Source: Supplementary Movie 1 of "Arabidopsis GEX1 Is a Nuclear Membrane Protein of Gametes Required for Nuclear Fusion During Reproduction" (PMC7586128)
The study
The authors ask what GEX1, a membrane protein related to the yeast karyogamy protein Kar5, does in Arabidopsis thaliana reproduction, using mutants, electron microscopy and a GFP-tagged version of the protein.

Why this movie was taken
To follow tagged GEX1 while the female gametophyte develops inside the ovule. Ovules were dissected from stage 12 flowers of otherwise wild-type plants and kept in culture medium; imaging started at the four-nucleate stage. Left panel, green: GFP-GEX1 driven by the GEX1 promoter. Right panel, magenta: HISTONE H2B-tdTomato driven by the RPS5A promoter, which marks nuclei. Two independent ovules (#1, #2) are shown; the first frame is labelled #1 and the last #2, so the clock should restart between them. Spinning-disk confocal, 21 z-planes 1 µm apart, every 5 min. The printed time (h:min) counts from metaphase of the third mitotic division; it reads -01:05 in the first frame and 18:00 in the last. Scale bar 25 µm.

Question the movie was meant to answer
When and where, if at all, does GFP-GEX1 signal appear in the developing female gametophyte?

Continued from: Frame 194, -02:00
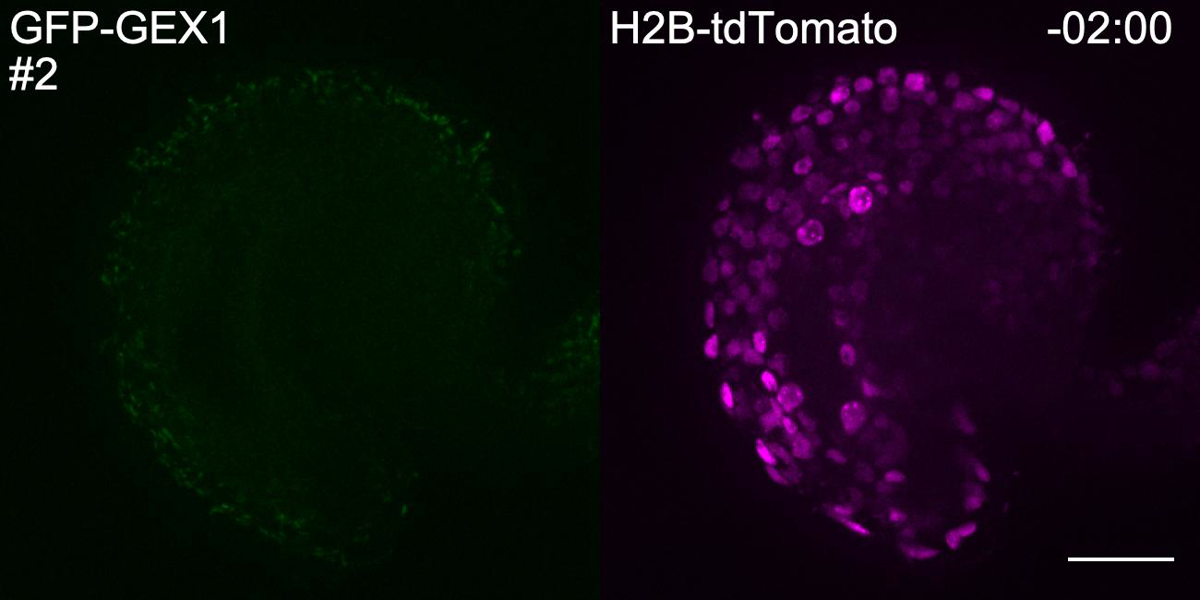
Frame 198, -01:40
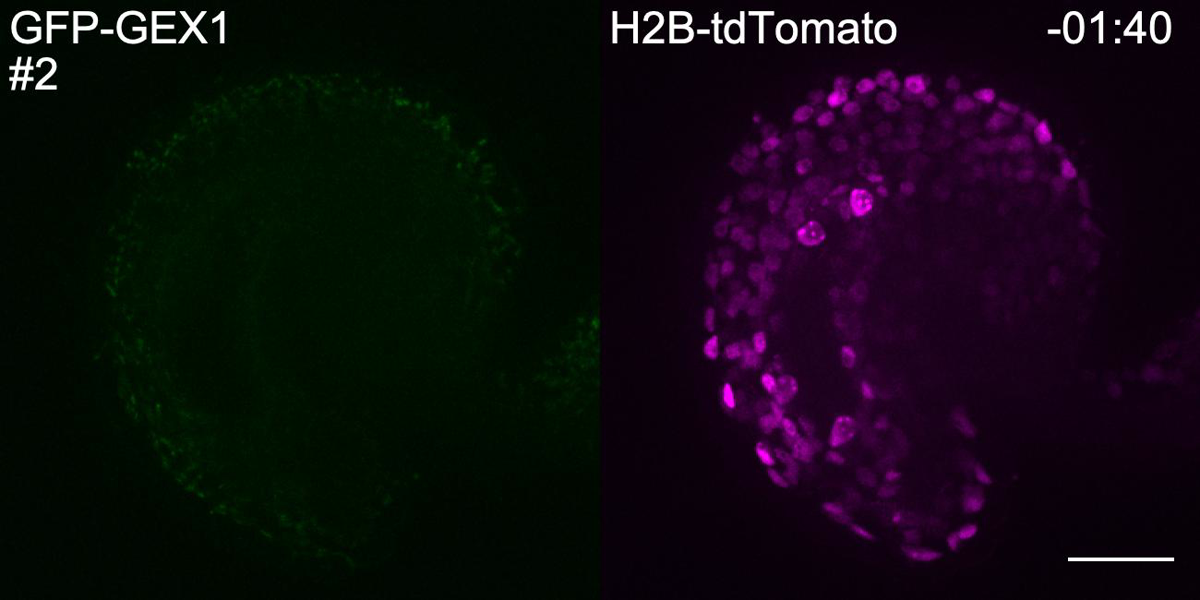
The second gametophyte is repositioning its micropylar nuclei while still in interphase. The nucleus nearer the inner curve moves steadily about 4 µm toward the micropyle, and its rounded outline becomes pear-shaped with the narrow end leading. Its neighbour shifts roughly 2-3 µm the other way, mostly late in the interval. Nearby integument nuclei and the chalazal pair hardly move, so this is not ovule drift. A tapered leading end suggests cytoskeletal pulling on a deformable nucleus, although squeezing between vacuole and sac wall could also shape it.

The pair is now staggered along the sac's axis rather than side by side, somewhat closer to the first ovule's layout. The difference I noted between the ovules may therefore be partly one of timing. Such movement could help set where the daughter nuclei will lie.

All four nuclei keep rounded foci within diffuse H2B-tdTomato, favouring chromocentres, with no clear prophase condensation. GFP-GEX1 remains undetectable around them.

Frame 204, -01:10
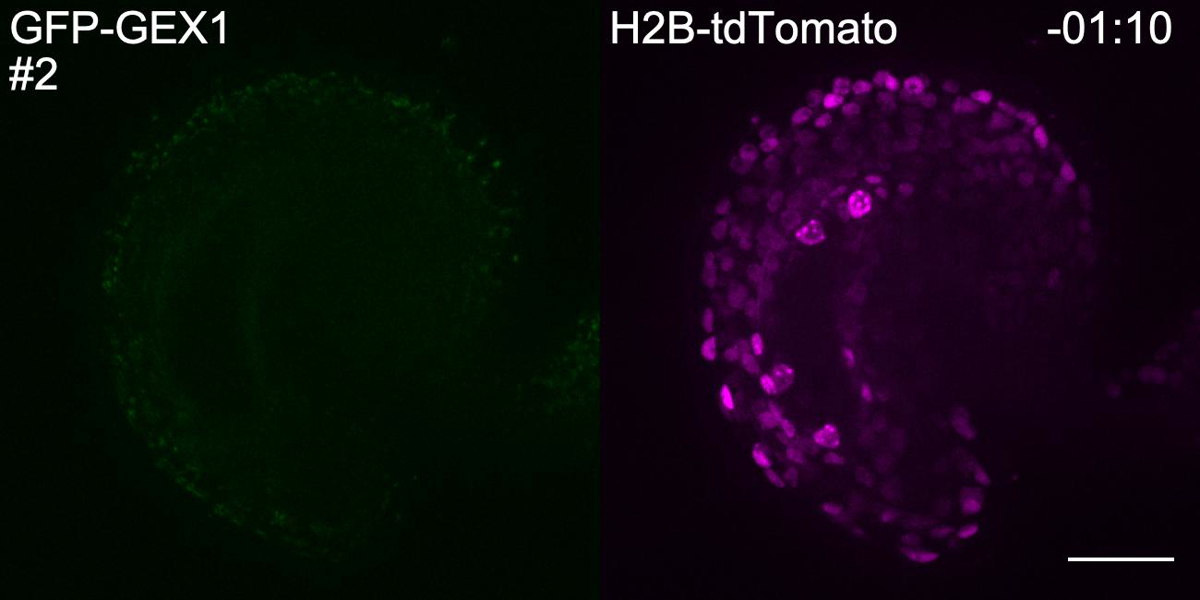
The second gametophyte is still repositioning its micropylar nuclei before mitosis, but the direction has changed. The nucleus nearer the inner curve, which had been heading toward the micropyle, now travels mainly across the sac toward the outer curve. It covers about 4 µm, roughly half of it in the first ten minutes, and its pear shape shortens into a more compact wedge. Its partner creeps about 2 µm chalazally past a stationary integument nucleus, so the pair becomes more staggered while staying about 18 µm apart. Relaxation of a cytoskeletal pull could explain the rounding, though nuclear rotation could also hide a tapered end.

The chalazal nuclei hold position. All four nuclei keep separate bright foci within diffuse H2B-tdTomato, so prophase condensation is not yet evident.

GFP-GEX1 remains undetectable around every nucleus. The faint line along the inner edge of the sac resembles the border autofluorescence of the first ovule.

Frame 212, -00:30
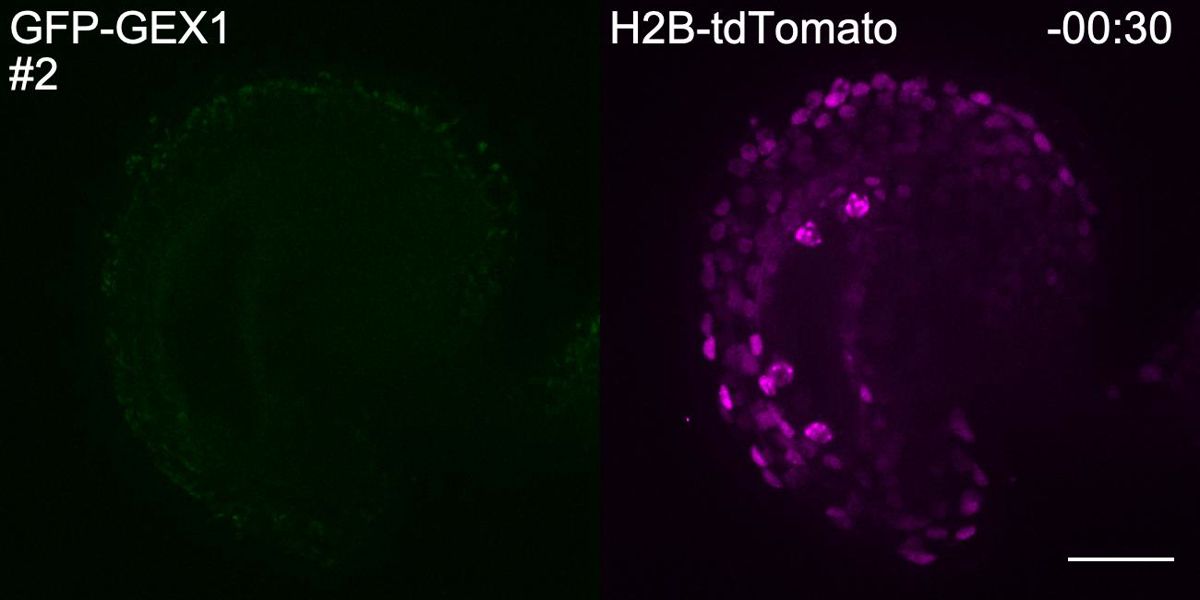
The second gametophyte appears to be moving from nuclear repositioning into prophase of its third mitosis. In both chalazal nuclei, H2B-tdTomato gradually gathers from discrete foci in diffuse chromatin into coarse, bright clumps with dark gaps, and the clumping is clearest by -00:30. The micropylar nucleus nearer the inner curve also becomes more clumped and compact. Its partner still shows foci around a darker interior, so it may be slightly less condensed, although an overlapping integument nucleus makes this hard to judge. No metaphase plate has formed, and the timing closely resembles that of the first ovule.

The inner-curve micropylar nucleus continues toward the outer curve by only 2-3 µm, mostly before -00:45, and then slows. Remodelling of interphase microtubules for division could explain this, but the cytoskeleton is unlabelled.

No GFP-GEX1 rim appears around any of the four nuclei, so this sac too approaches division without detectable GEX1.

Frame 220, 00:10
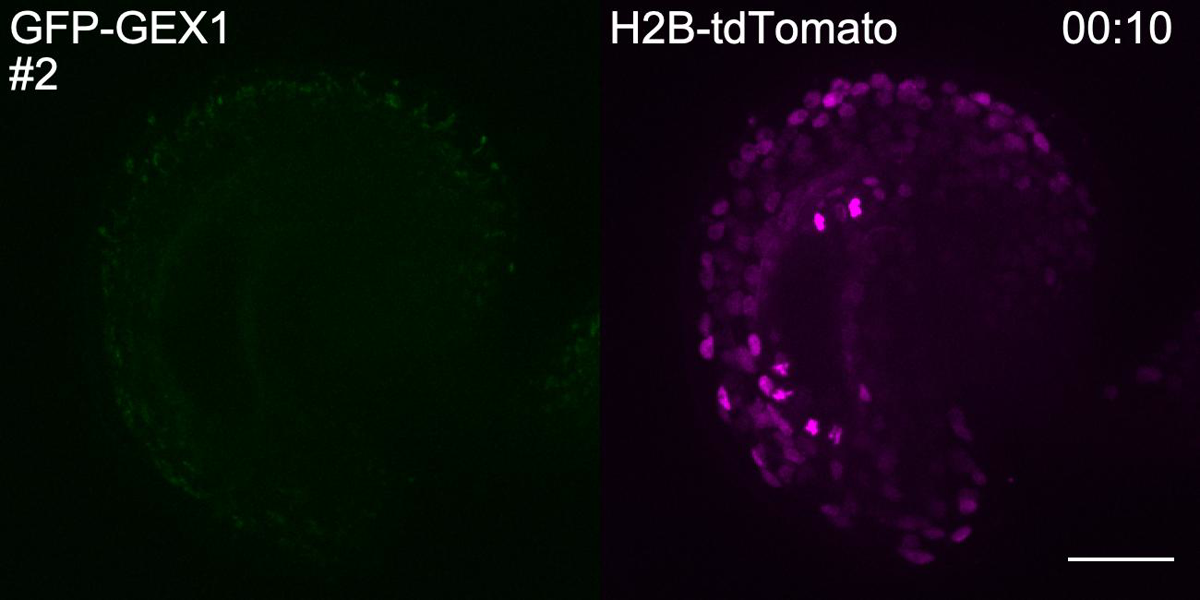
The second gametophyte passes through its third mitosis nearly synchronously, repeating the first ovule's sequence. Chromatin condenses slowly until -00:05, when both micropylar nuclei hold discrete H2B-tdTomato dots around a still-rounded outline. These are probably condensed chromosomes at the nuclear periphery, so the less condensed micropylar nucleus has caught up. By 00:00 all four nuclei have collapsed into compact masses, presumably after envelope breakdown and spindle capture.

By 00:10 both micropylar nuclei are in anaphase, with sister masses about 6 µm or more apart, while each chalazal nucleus remains one compact mass. Because the first ovule looked similar, a brief chalazal lag becomes more plausible, though end-on spindles could still hide separation. The micropylar nucleus nearer the central vacuole divides along the sac's axis and the other more across it. This recurring geometry suits egg-polar and synergid pairs respectively, although fates are not yet visible.

GFP-GEX1 remains undetectable in the sac through division.

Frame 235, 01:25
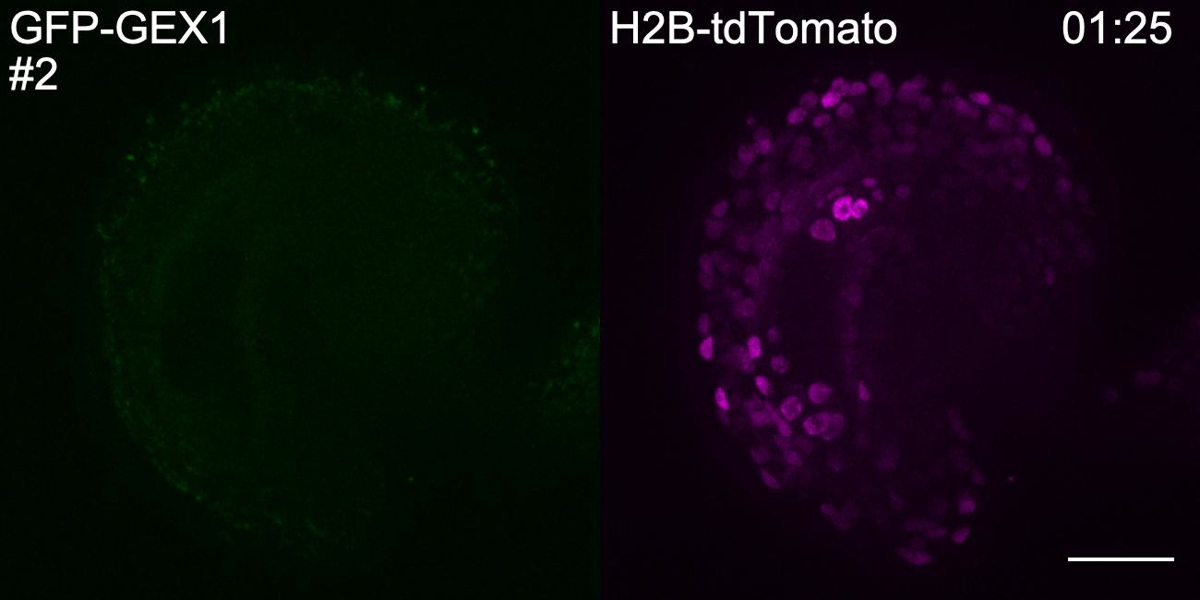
The second gametophyte has left mitosis and is rebuilding interphase nuclei, already showing the first ovule's asymmetries. The chalazal masses have separated by 00:15, so they trail the micropylar ones by only about five minutes, and by 00:25 both ends contain rounded daughters. Four micropylar nuclei are distinguishable; the chalazal group resolves into three bodies, with a fourth probably overlapping the brightest. H2B-tdTomato spreads from coarse clumps into rings around dark centres, probably reforming nucleoli.

The innermost chalazal nucleus swells and dims most, while its neighbours stay compact and bright. Similar histone content in a larger volume would explain this, as would more active import in a future polar nucleus. It first shifts a few micrometres toward the vacuole, then toward the outer curve.

The innermost micropylar nucleus travels about 9 µm, mostly across the sac toward the inner curve. It swings to the far side of its nearly stationary presumed sister, the likely egg nucleus, yet remains the nucleus nearest the vacuole, as a future polar nucleus should. Recurrence in both ovules suggests regulated positioning. In cultured Arabidopsis ovules, polar nuclei cross the sac with the edge of the forming cell plate (PMC7997040), so cellularisation could be carrying it; membranes are unlabelled here.

No GFP-GEX1 surrounds these nuclei, so envelope reassembly again proceeds without detectable protein.

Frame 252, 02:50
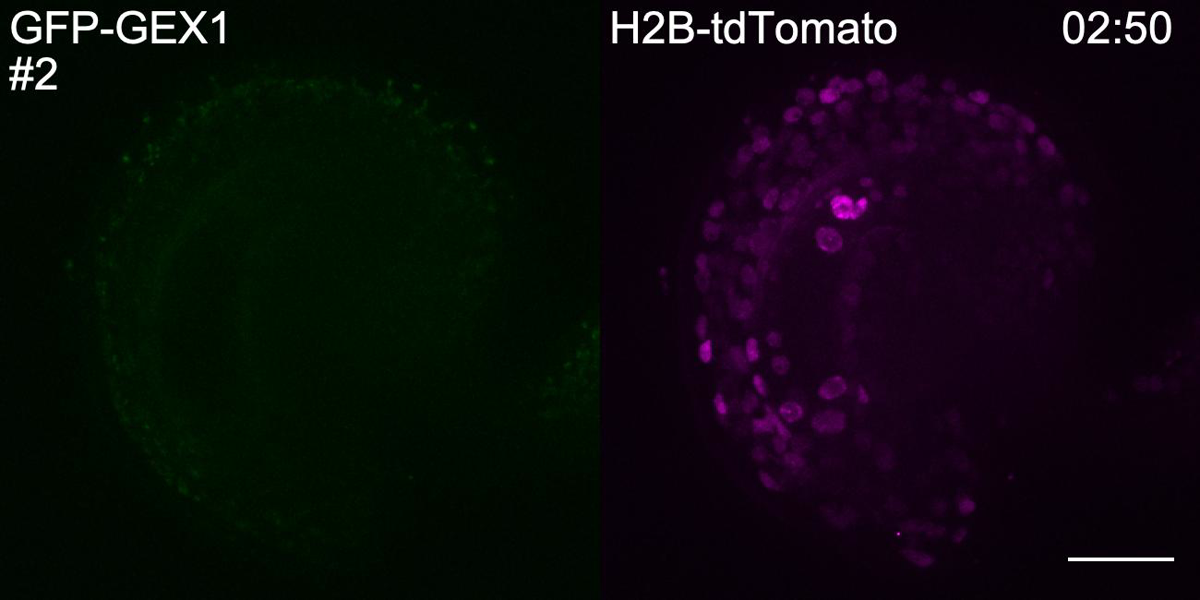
The second gametophyte is in its post-mitotic positioning phase, and its chalazal polar candidate is beginning to leave the antipodal group. This nucleus stays near the outer curve until 02:20, often with an angular outline, then moves about 3 µm toward the micropyle and rounds up by 02:50. In the first ovule, a small micropylar shift instead preceded the sideways one, so the route probably varies. Cytoskeletal pulling in peripheral cytoplasm could drive the move, with rounding as tension eases. The bright presumed antipodal nuclei hold position.

At the micropylar end, the nucleus that swung round its sister is still the one nearest the vacuole, so it remains the polar candidate. It shifts about 3 µm further toward the inner curve by 01:40, then only wavers, while its sister, the likely egg nucleus, stays by the outer-curve side. By 01:55 the two presumed synergid nuclei below them appear as one body, presumably overlapping in depth since fusion this early is unlikely. The polar candidates remain about 35 µm apart.

GFP-GEX1 remains undetectable in the sac, as in the first ovule at this stage.

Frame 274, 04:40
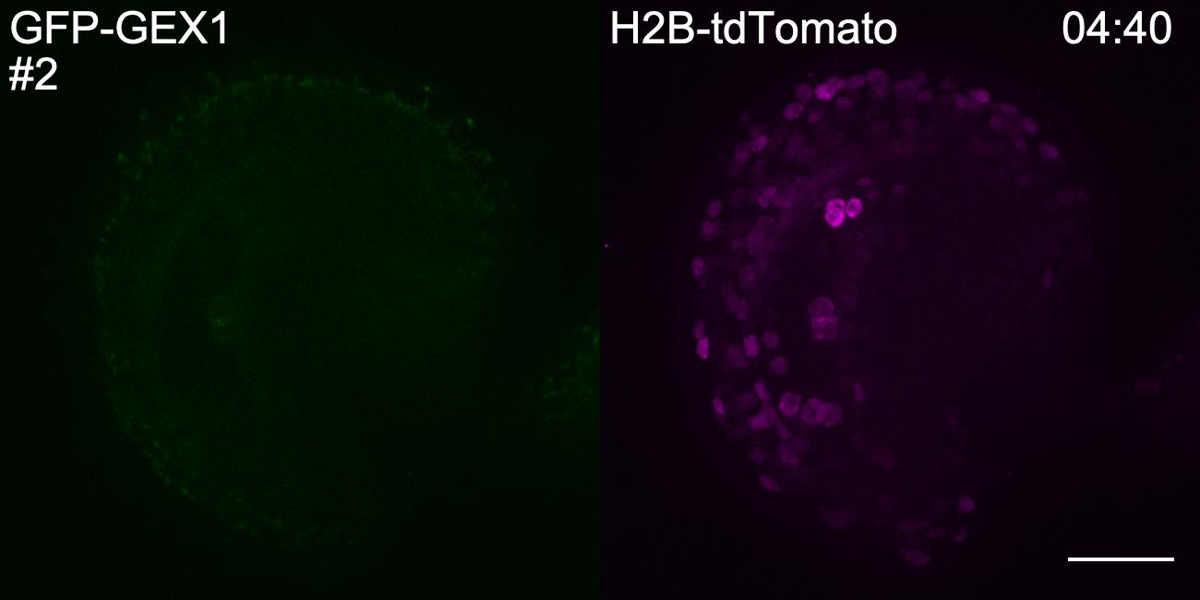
The central cell of the second ovule brings its polar nuclei together, and GFP-GEX1 first becomes convincing on the touching pair. The micropylar nucleus moves first, covering about 12 µm between 03:10 and 03:45. The chalazal one, drawn to a point toward the outer curve at 03:10, barely advances until 03:25, then travels roughly 14 µm by 04:05, when the two meet. This suggests separately timed, probably cytoskeletal transport; actin is known to position nuclei in the female gametophyte (PMC10609895). Here both nuclei share the journey and meet mid-sac, whereas in the first ovule the chalazal nucleus did most of the travelling.

The traveller is the nucleus that had swung round its sister after mitosis, confirming it as the micropylar polar nucleus. The synergid body resolves into two by 04:40, supporting overlap rather than fusion.

GFP-GEX1 is a diffuse haze as the nuclei meet, a thin outline around the chalazal nucleus by 04:20, and a bright patch at the polar junction from about 04:25 to 04:40. Here it becomes clear just after contact, whereas in the first ovule a rim came about ten minutes before. Contact is therefore unlikely to be the trigger; both may follow central cell progress. The still-distinct H2B-tdTomato lobes overlap more, without clear fusion.

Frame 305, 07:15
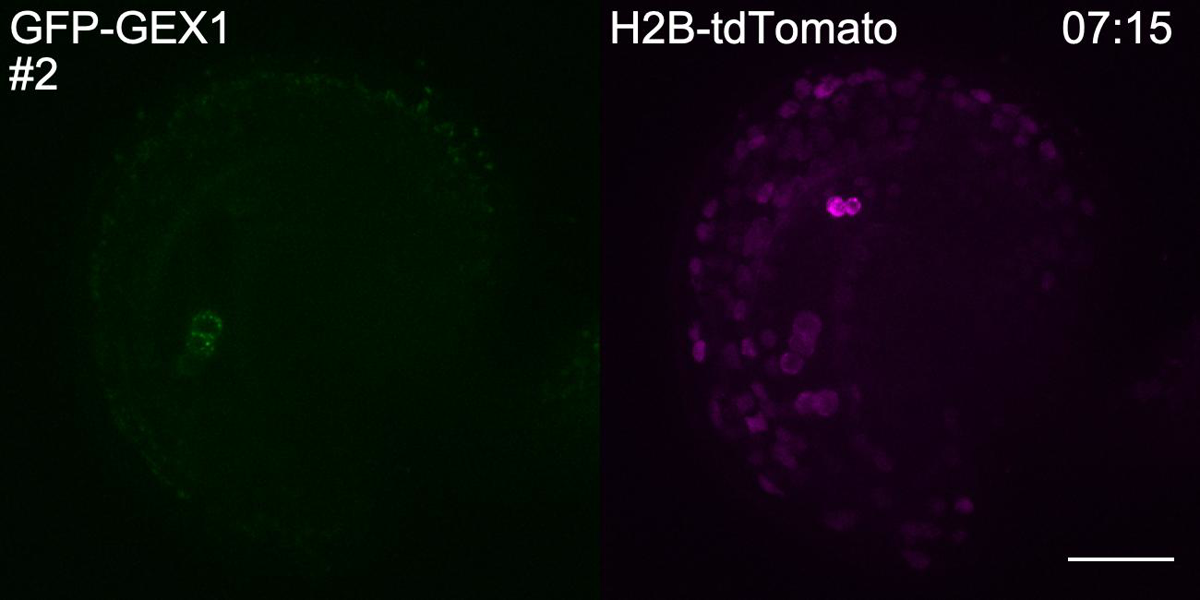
The central cell now loads GFP-GEX1 onto both polar nuclei while they remain in contact but separate, and the egg nucleus moves up beside them. GFP-GEX1 already speckles the pair at 05:00-05:05, with its brightest patch at the junction, and forms strong outlines by 05:30-05:55. By 06:25 it draws a sharp line between the nuclei, which suggests two apposed envelopes rather than one shared one. That boundary and the two H2B-tdTomato lobes persist at 07:15, so fusion is not yet visible. As in the first ovule, GEX1 is in place beforehand.

The pair moves about 5-6 µm toward the egg apparatus by 05:30, then drifts partly back. The egg nucleus travels nearly 10 µm chalazally and abuts the pair by about 06:00, mostly by its own movement. It therefore arrives before polar fusion, as in the first ovule, so fusion is probably not its trigger.

A faint GFP-GEX1 haze covers the egg nucleus from about 06:25 and grows to 07:15, though stray light from its bright neighbours could contribute. The brighter antipodal nuclei lack a rim.

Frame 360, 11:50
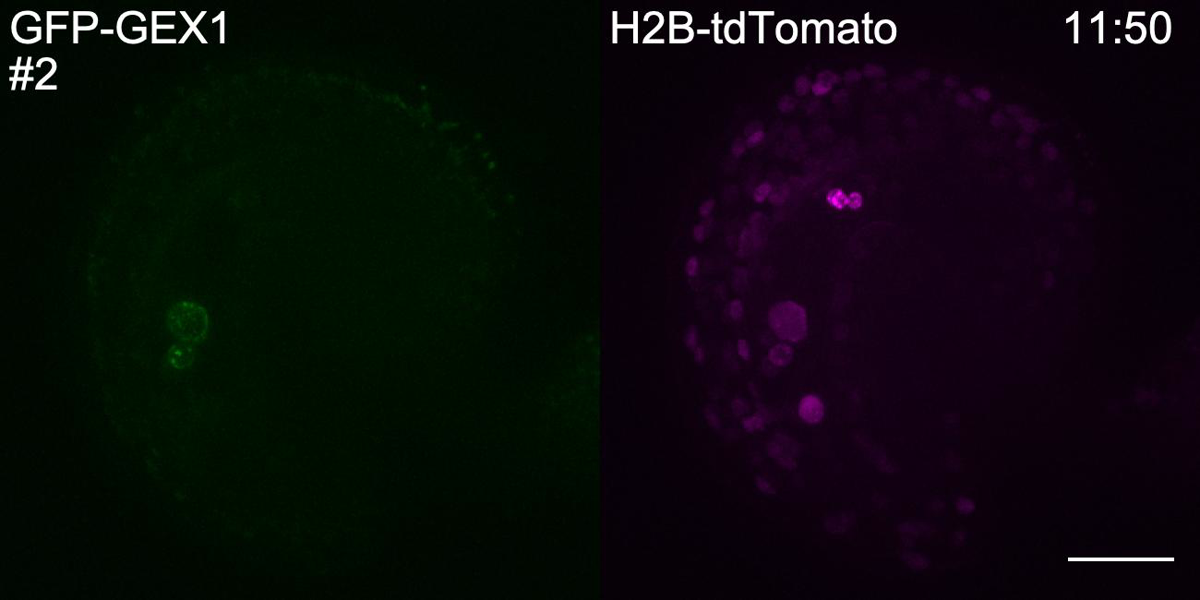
The central cell appears to complete polar nuclear fusion, after GFP-GEX1 has already outlined both nuclei. GFP-GEX1 draws a sharp line between them until 07:35; the line breaks into puncta by 08:00 and a single speckled outline surrounds the nucleus by 08:45. The two H2B-tdTomato lobes become one broad body over the same period and round into a single nucleus, about 9 µm across at 11:50. Loss of the boundary together with the lobes favours envelope merger over overlap. The boundary goes nearly four hours after contact and rounding follows within another one or two, so meeting alone is not the slow step. The order again fits a Kar5-like role without proving it.

The egg nucleus stays beside the central cell nucleus while its GFP-GEX1 grows from haze to a clear outline by 08:30 and gains bright spots by 09:35-10:20, so stray light no longer explains it. Both nuclei shift a few micrometres toward the outer curve.

The synergid nuclei overlap, show two lobes at about 11:00, then overlap again, so they have not fused. Neither they nor the antipodals show a clear rim despite brighter H2B-tdTomato, arguing against bleed-through as the source of the egg signal.

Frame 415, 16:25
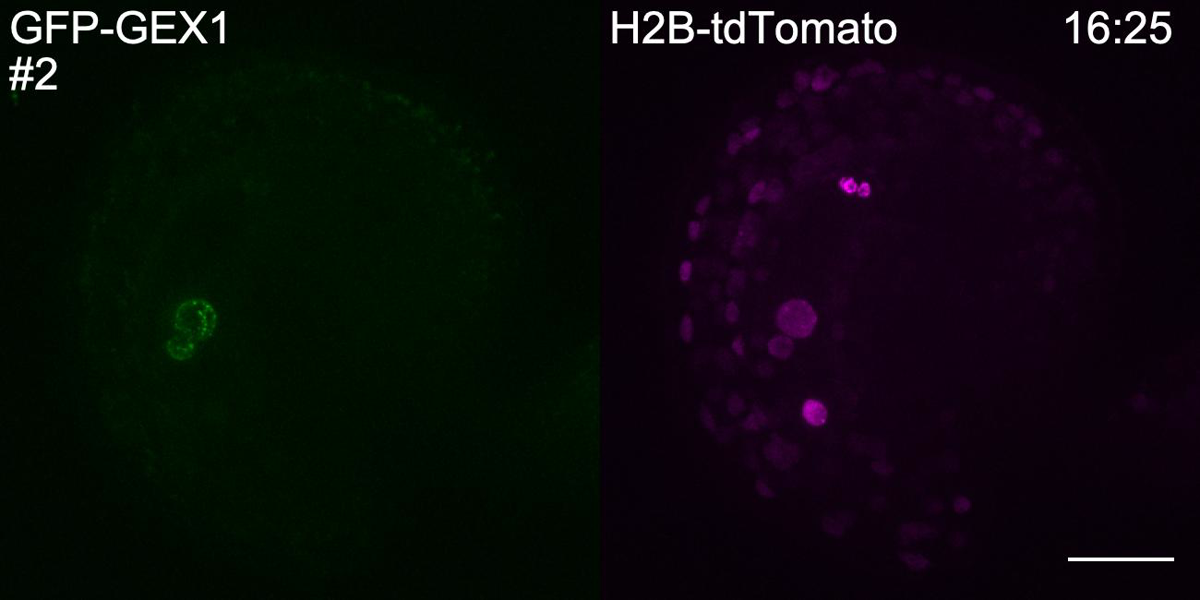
The second gametophyte is maintaining its mature arrangement while GFP-GEX1 keeps building up and then holds, hours after polar fusion. Total signal on the central cell and egg nuclei rises by about three quarters between 11:50 and 15:10 and then slips back slightly. The central cell keeps one nucleus, which flexes between round and broader outlines, about 9-11 µm across, without splitting back into lobes. An inner arc or row of GFP-GEX1 puncta appears inside its ring at 13:10, again at 14:20-15:30, and as a curved row at 16:25. With H2B-tdTomato still undivided, this recurring line is more likely an envelope fold or patches on the near or far surface than a returning boundary. The egg nucleus holds bright spots until about 16:10 and looks more even and weaker only at 16:25, which suggests mobile patches, possibly in ER-linked domains.

The antipodal nuclei stay bright and look slightly more compact. They move about 4 µm away from the egg apparatus while neighbouring integument nuclei shift only about 1 µm. In other cultured ovules the central cell elongates toward the chalaza as the antipodals appear to collapse (PMC7997040), so sac lengthening is the likely cause. An integument cell dividing around 14:00 shows that the surrounding tissue still proliferates.

The antipodals and overlapping synergids still lack a GFP-GEX1 rim.

